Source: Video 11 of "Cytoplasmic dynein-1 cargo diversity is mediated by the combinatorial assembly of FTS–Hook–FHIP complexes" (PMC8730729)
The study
The authors ask how a single microtubule motor, cytoplasmic dynein-1, can carry many cargos in human cells. They study adaptor complexes made of FTS, a Hook protein and a FHIP protein, using proteomics, purified proteins and live-cell imaging.

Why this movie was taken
To test how the state of Rab1A, a small GTPase of ER-to-Golgi transport, relates to FHIP2A. Living human U2OS cells with FHIP2A knocked out stably express FHIP2A-TagRFP-T-V5 and are transfected with EGFP-Rab1A. Rows: top, wild-type Rab1A; middle, Q70L (GTP-locked); bottom, S25N (GDP-locked). Columns: left, EGFP-Rab1A (grey); middle, FHIP2A-TagRFP-T (grey); right, merge (Rab1A green, FHIP2A magenta, overlap white). Spinning-disk confocal, single plane, triggered two-colour acquisition, one image per channel every 500 ms for 1 min; printed clock 0.0 to 60.0 s. Scale bar 5 µm. Each row is a different cell.

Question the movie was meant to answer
How do the distribution, shape and movement of the Rab1A and FHIP2A signals compare with each other, and do they differ between the three Rab1A forms?

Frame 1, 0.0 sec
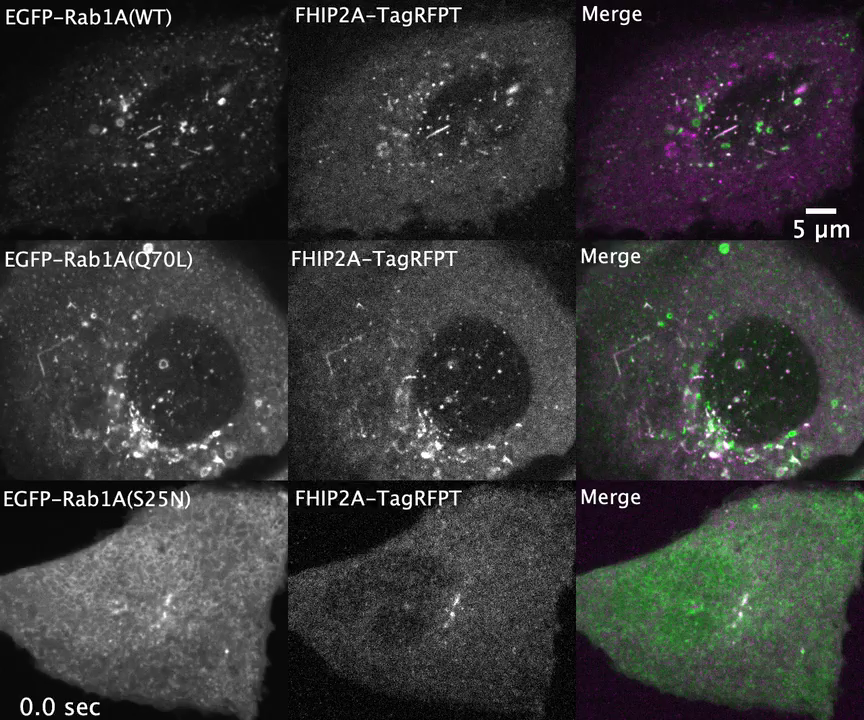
Rab1A is a membrane switch. Loaded with GTP, it sits on ER-to-Golgi carriers and early Golgi membranes and recruits effectors; in its GDP form it can be extracted to the cytosol. FHIP2A belongs to an FTS-Hook-FHIP complex, whose Hook protein can link cargo to dynein and so to transport toward microtubule minus ends. The three Rab1A forms test whether FHIP2A's membrane recruitment follows Rab1A's nucleotide state.

In the wild-type cell, both proteins already share many puncta and a straight tubule several micrometres long, while much FHIP2A remains diffuse in the cytosol. The match is incomplete: some vesicle-like rings carry mainly Rab1A. With GTP-locked Q70L, both mark a dense cluster beside the nucleus, probably Golgi or pre-Golgi membrane, plus scattered puncta and thin, bent tubules whose shape suggests pulling along microtubules. Spots within the nuclear outline probably lie on membranes just above or below the nucleus.

With GDP-locked S25N, Rab1A spreads through a fine, ER-like meshwork and cytosol, and FHIP2A is largely diffuse. One short row of elongated structures still carries both, so recruitment is reduced but not absent; endogenous Rab1 may sustain it. Whether any of these carriers move cannot be judged from one frame.

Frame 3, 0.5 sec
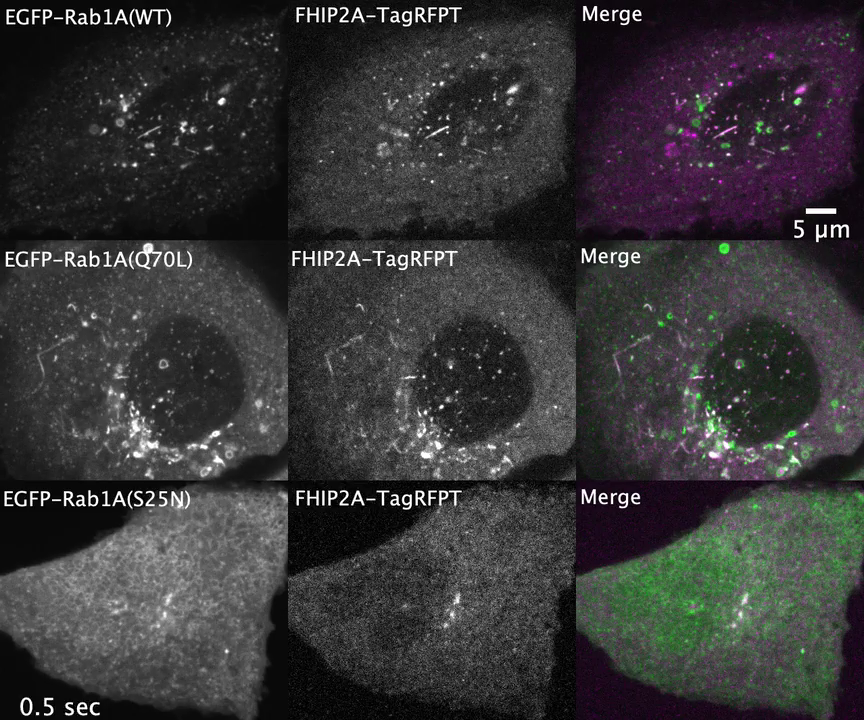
The thin membranes marked by GTP-locked Rab1A are flexible and under changing force, and FHIP2A follows their shape changes. Within half a second, the small angular carrier away from the nucleus in the Q70L cell becomes a smooth hook in both channels, and a short FHIP2A-rich rod at the nuclear edge straightens with little net displacement. Motors pulling on part of a membrane could do this, but so could thermal bending or tilting through the focal plane. The long bent tubule keeps its corner, as if held on crossing microtubules; a faint Rab1A tail now continues from its lower arm, either extending or entering focus.

The wild-type cell's straight tubule and the shared row in the S25N cell stay essentially in place, so co-labelling does not by itself mean transport. The earlier note needs one addition: the wild-type mismatch runs both ways, since some rings or larger bodies persistently carry mainly FHIP2A, suggesting that Rab1A abundance alone does not set FHIP2A binding.

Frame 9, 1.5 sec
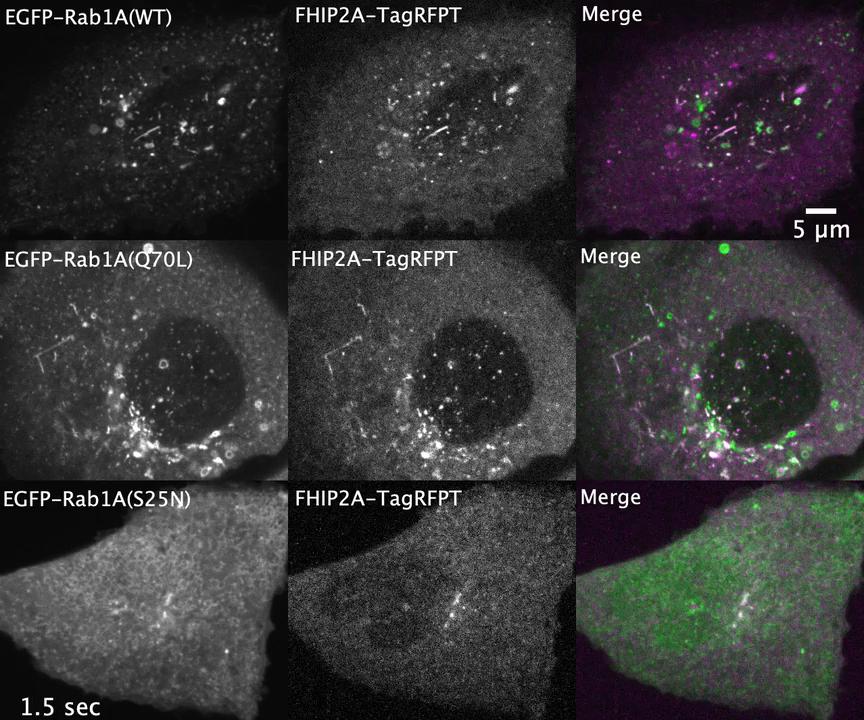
The membranes carrying GTP-locked Rab1A keep remodelling, and FHIP2A stays on them as they change shape. In the Q70L cell, the small hook opens into a longer, slanted rod in both channels, while the FHIP2A-rich rod at the nuclear edge draws up into a compact body. The long tubule keeps its corner while its upper arm becomes straighter and more continuous, its lower arm shortens and the faint Rab1A tail disappears. This would fit tension pulling membrane toward the upper arm around a fixed point, but the tail may simply have left the focal plane. None of these changes shows which motor acts, or in which direction relative to microtubule polarity.

The shared row in the S25N cell keeps its shape and place: its upper rod stays about 1.5 µm long in Rab1A. The few membranes that retain FHIP2A there are not visibly being pulled, while most FHIP2A remains diffuse. The wild-type tubule also shows little net movement, so even shared, elongated carriers can pause for a second or more.

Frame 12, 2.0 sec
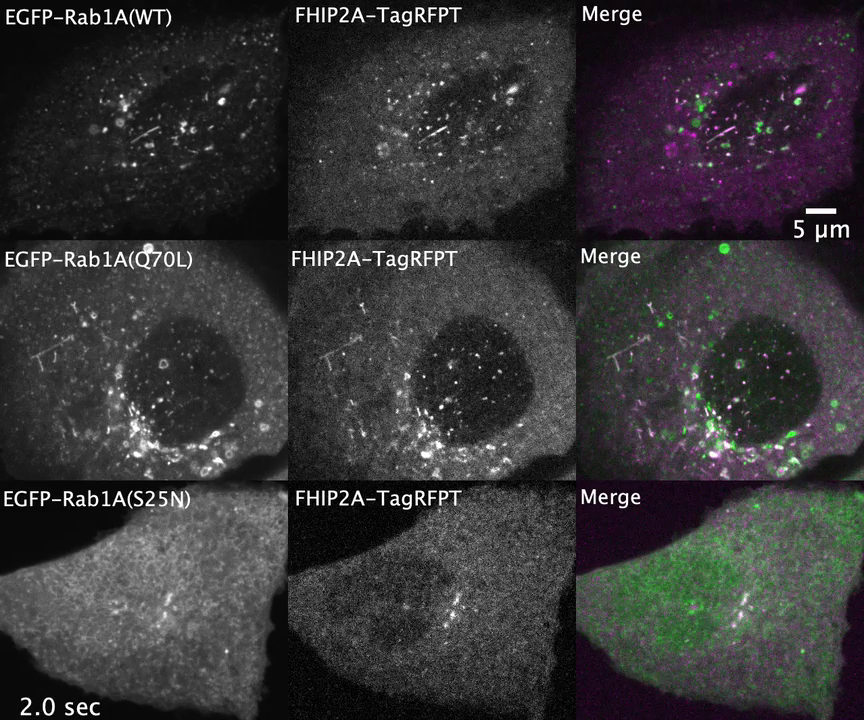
Membrane carrying GTP-locked Rab1A now branches, and FHIP2A follows it into the new branch. In the Q70L cell, the upper arm of the long tubule extends in a straight line about 1 µm past its former corner, away from the nucleus, while the lower arm keeps its length of nearly 3 µm and becomes a side branch. Growth of this size in half a second is within reach of a motor pulling a tube along a microtubule. The outward direction would probably suit a kinesin better than dynein, but microtubule polarity is not shown and a segment may simply have entered focus. Because the side arm did not shorten, the new arm was not made by sliding it round the corner, which now looks more like a membrane junction than a simple bend around a fixed point. The nearby rod also shortens and forks at one end in both channels.

The S25N row and the wild-type tubule remain nearly stationary.

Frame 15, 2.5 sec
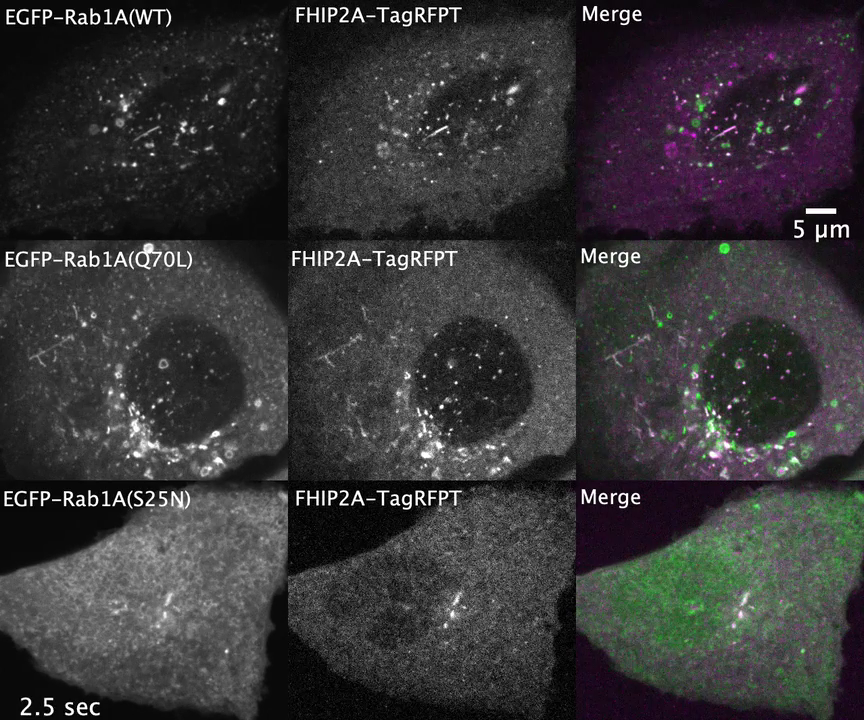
GTP-locked Rab1A membrane is being redrawn into thinner tubes, and FHIP2A stays along them. In the Q70L cell, the short forked rod becomes a longer, fainter thread in both channels and its fork is no longer clear. The dimming fits the same membrane and bound protein being spread over a greater length, probably by pulling along a microtubule, although tilt into or out of the focal plane could contribute. The long tubule keeps its outer extension, with perhaps slight further growth, which makes a passing focus artefact less likely. Its side branch shortens to about 2 µm and swings while its base barely moves, as expected if the junction is held but the branch tip is free or pulled in a new direction.

In the S25N cell, the shared row is unchanged: an upper rod, continuous in Rab1A in every frame so far, and two spots below it. Its FHIP2A signal varies from frame to frame, within the noise. The wild-type tubule stays nearly in place, with only a slight bend.

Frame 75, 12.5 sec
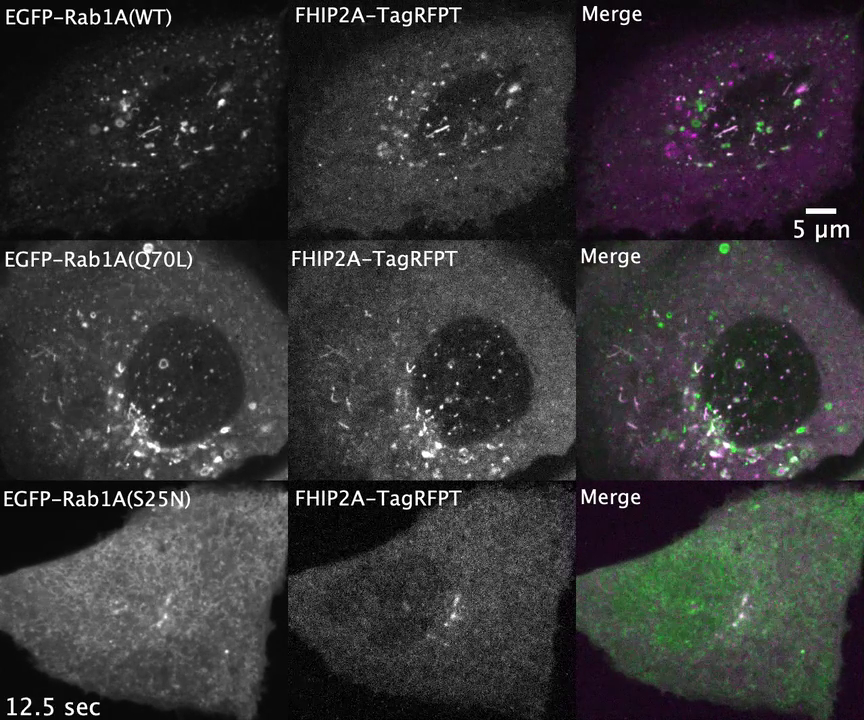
GTP-locked Rab1A membrane shortens and stretches again with little net travel, and FHIP2A stays with it. In the Q70L cell, the outward extension of the long tubule is lost by 5 s as its side branch regrows; the arm toward the nucleus then fades, leaving a short, bright, roughly cross-shaped body at the junction by 10 s. Over the next two seconds it spreads back into faint, branching threads. Brightness falling as length grows supports the earlier idea that one pool of membrane and bound protein is being drawn out. Opposing pulls along crossing microtubules, with elastic recoil when one side lets go, would probably produce this. The earlier outward extension was therefore not the start of sustained transport.

The FHIP2A-rich membrane at the nuclear edge lengthens to a rod, then folds into a V, while nearby threads become a hook and short rods.

In the S25N cell, the shared row keeps its main bodies in place, and the lower two become linked in Rab1A. The wild-type tubule is also still in place, varying only between about 4 and 5 µm in length, so its pause lasts at least ten seconds, or it is anchored.

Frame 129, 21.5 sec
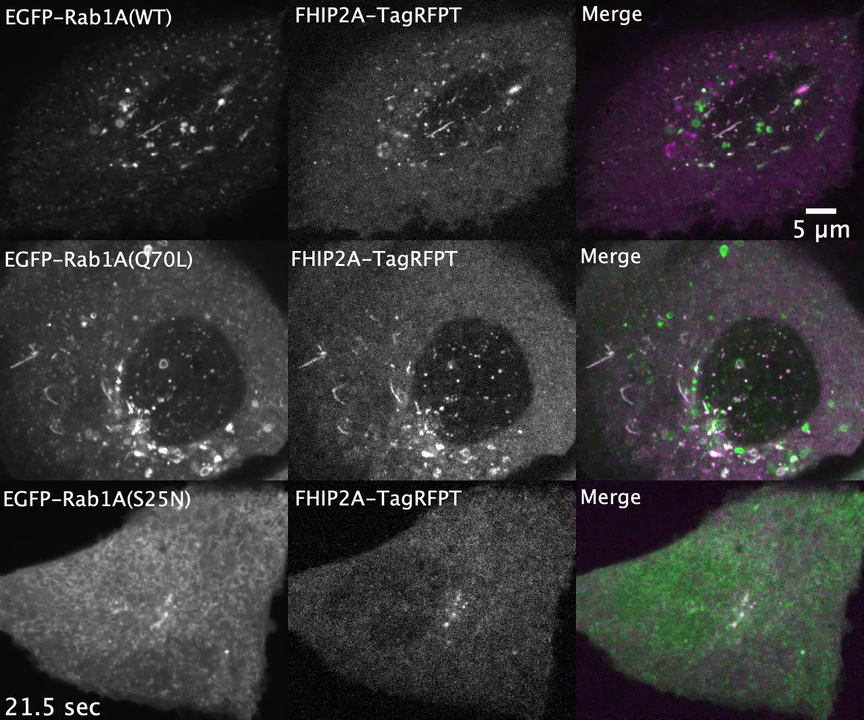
GTP-locked Rab1A membrane in the outer cytoplasm is drawn out into a straight tube from a fixed junction, with FHIP2A along its length. The branching threads first gather into a bright X. Between 15 and 21 s one outer arm then extends almost 4 µm, at up to about 0.9 µm per second, while the others shorten. The result is a tube just over 5 µm long, still hooked at the junction near its nuclear end. That speed suits motor pulling on a microtubule, and the shrinking side arms suggest that their membrane feeds the growing one.

Nearby, a C-shaped carrier opens into an arc. A long curved thread now runs beside the nucleus in both channels, while neighbouring round bodies carry mainly Rab1A, so GTP-locked Rab1A alone does not ensure strong FHIP2A recruitment.

In the wild-type cell, a thin rod carrying both proteins drifts, pauses from 15 to 18 s, then moves about 1.6 µm in 1.5 s and bends. Shared carriers therefore move in stops and starts with wild-type Rab1A too, even while the main tubule stays put and becomes slightly longer and thinner. The S25N row stays in place.

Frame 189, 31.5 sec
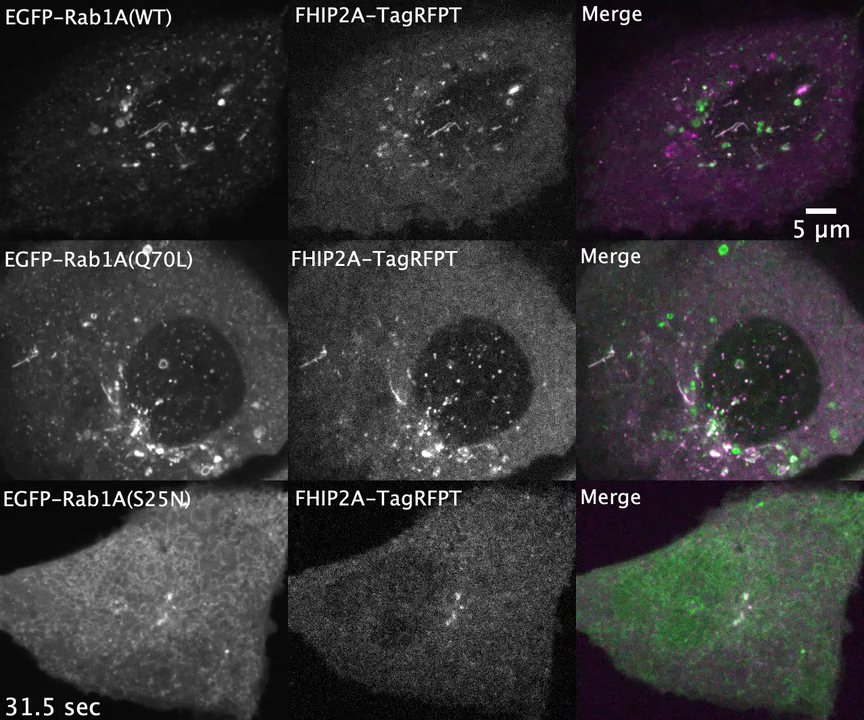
Membranes carrying GTP-locked Rab1A behave differently within one cell, and FHIP2A stays on the Rab1A membrane in each case. The outer tubule in the Q70L cell keeps its place, its far end wavering by about 1.5 µm, but its nuclear end splays into several short arms by 26–28 s and folds back to a hook by 31.5 s. The site where it is held is thus where the membrane branches. The arc nearer the nucleus shortens to a small rod by 26 s and is gone from both channels by 29 s, by retraction or loss of focus; selective loss of FHIP2A would have left Rab1A behind. Beside the nucleus, an angled, L-like thread becomes a single curved tube by 31.5 s, joined or pressed against the juxtanuclear cluster.

In the wild-type cell, the rod that had paused moves again, covering over 3 µm in the 2 s to 26 s, and meets the end of the resting tubule. They then form one continuous tubule over 8 µm long at 27 s, probably by fusion or close alignment, which shortens to about 5.5 µm with a bent end. Both signals stay together throughout, so fast transport and joining do not need GTP-locked Rab1A. The S25N row stays put as a few spots.

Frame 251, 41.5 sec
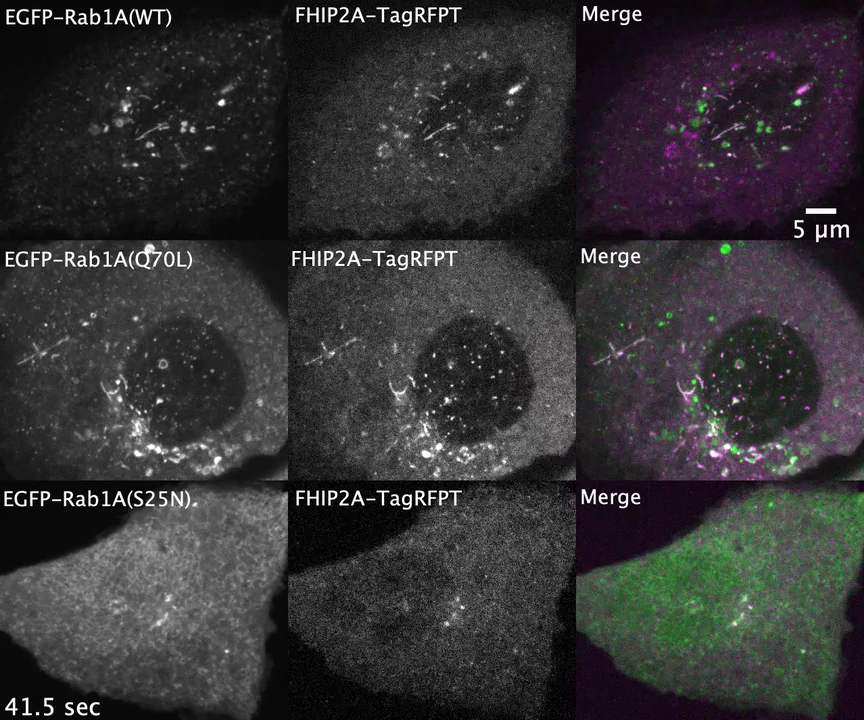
Separate tubules carrying GTP-locked Rab1A come to form one long tubule, with FHIP2A along every part. In the Q70L cell, a second, hooked tubule appears nearer the nucleus from about 33 s, clearly apart from the outer one. Threads bridge the gap around 37–39 s, giving a branched tubule nearly 10 µm long by 41.5 s. Its nuclear end was not pulled inward: it lies where the second tubule already ended, close to where the inner end of the long bent tubule lay at the start. That site is probably a lasting attachment. Meanwhile the far end draws back about 2 µm at 38–39 s and then regrows about 1 µm. Cross-arms, clearest at 40.5 s, shorten within a second while the long axis persists. Fusion is not proven, since overlap along one microtubule would look similar.

Beside the nucleus, the single curved tube is now a U-shaped cup, opening from a narrower V within about a second, with both proteins along it.

The wild-type tubule's upper arm reaches about 2 µm further, to a group of round Rab1A bodies, at 34.5 s. It then withdraws, splits into two strands and ends as a forked form, in both channels. The S25N row remains a few spots in place, with FHIP2A otherwise diffuse.

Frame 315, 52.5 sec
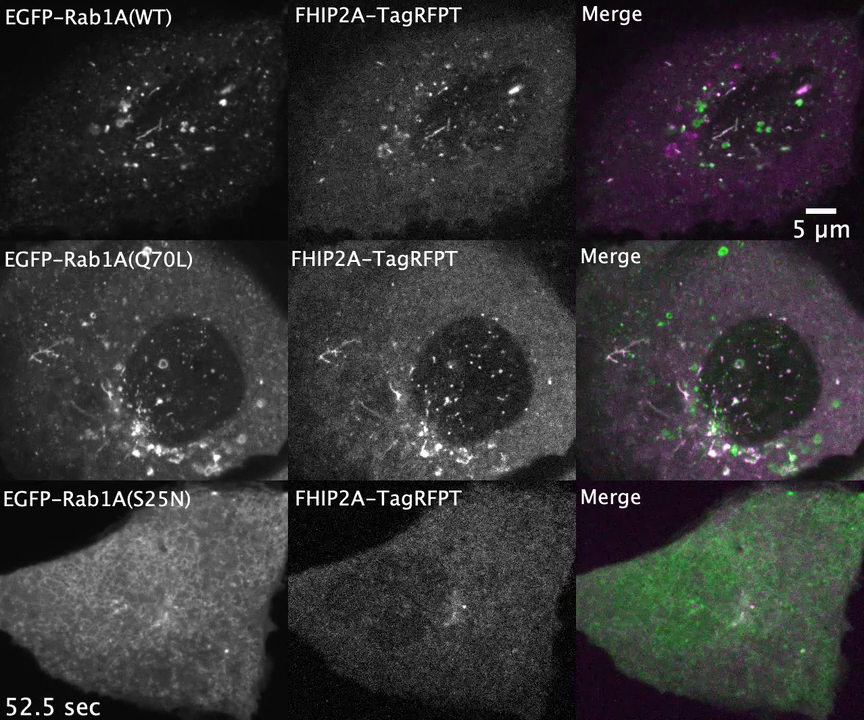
Membrane carrying GTP-locked Rab1A has shortened from its outer side and gathered into branches, with FHIP2A along all of them. In the Q70L cell, the long tubule is straight and almost unbranched at 48 s, then grows side arms. Its nuclear end stays put throughout, but by 52.5 s the far end has drawn in about 2 µm, much of it in the last second or so, and is folded into a fork. Such a sudden loss of length fits membrane recoiling toward a held inner end when an outer pull gives way. Dynein-led creep toward the nucleus is less likely, because the inner end has not advanced.

Beside the nucleus, the U-shaped cup has narrowed to a Y by 50 s, then to a bent stalk. A long thin thread carrying both proteins appears by 45 s in the cytoplasm, apart from the juxtanuclear cluster, and swings until its inner end points at the cluster. It was therefore not seen growing out of the cluster.

The wild-type tubule also remodels strongly: one end folds into a hairpin at 44–46 s, opens to a tubule over 8 µm long at 47.5 s, then shortens to about 5 µm with an upright arm. In the S25N cell, the upper part of the row fades to a faint patch in both channels, through remodelling or focus.

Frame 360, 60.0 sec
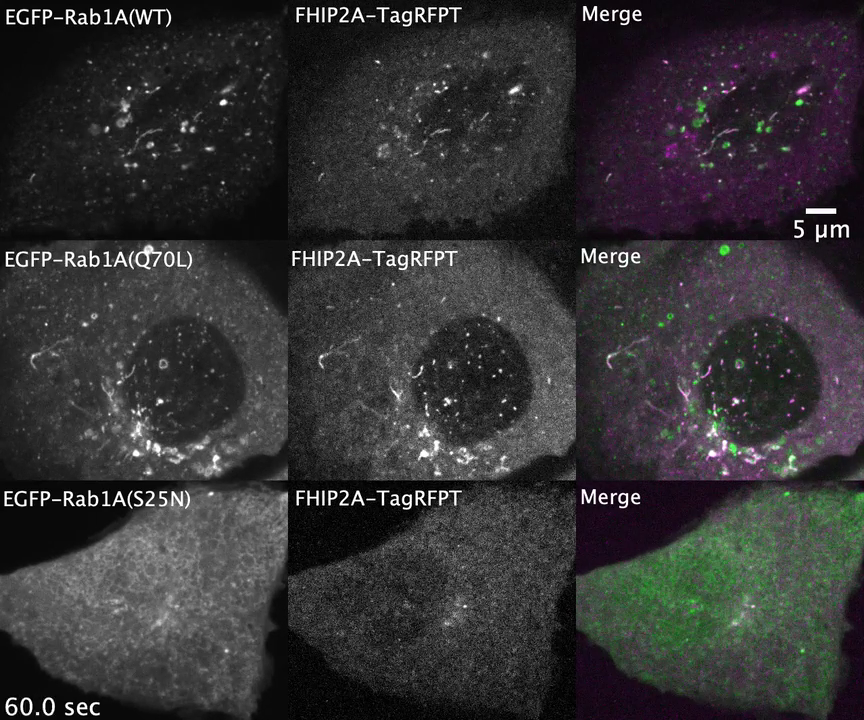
Membrane carrying GTP-locked Rab1A has simplified and settled, and FHIP2A stays along it. In the Q70L cell, one arm of the outer tubule's fork lengthens to more than 4 µm by 55.5 s, then shortens and curls into one bright hook by 57.5 s, joined to a thinner arm toward the nucleus. Both ends then stay nearly in place to 60 s, which fits slack branches being absorbed or folded together better than continued creep inward. Beside the nucleus, the bent stalk is again Y-shaped. The short rod that was already at the nuclear edge lengthens, arches over between 54 and 56 s and lies as a curved rod across the edge of the nucleus, again in both channels.

The lower end of the wild-type tubule branches at 58–59 s, and the tubule becomes a single wavy thread reaching roughly 3 µm further. In the S25N cell, the row remains in place as spots and haze, with most FHIP2A diffuse.

Across these three cells, FHIP2A recruitment is weakest with GDP-locked Rab1A: bright FHIP2A structures cover about 0.5% of the cell, against about 1.5% in the other two, supporting nucleotide dependence. Shared remodelling does not show that FHIP2A drives it, or that dynein does.

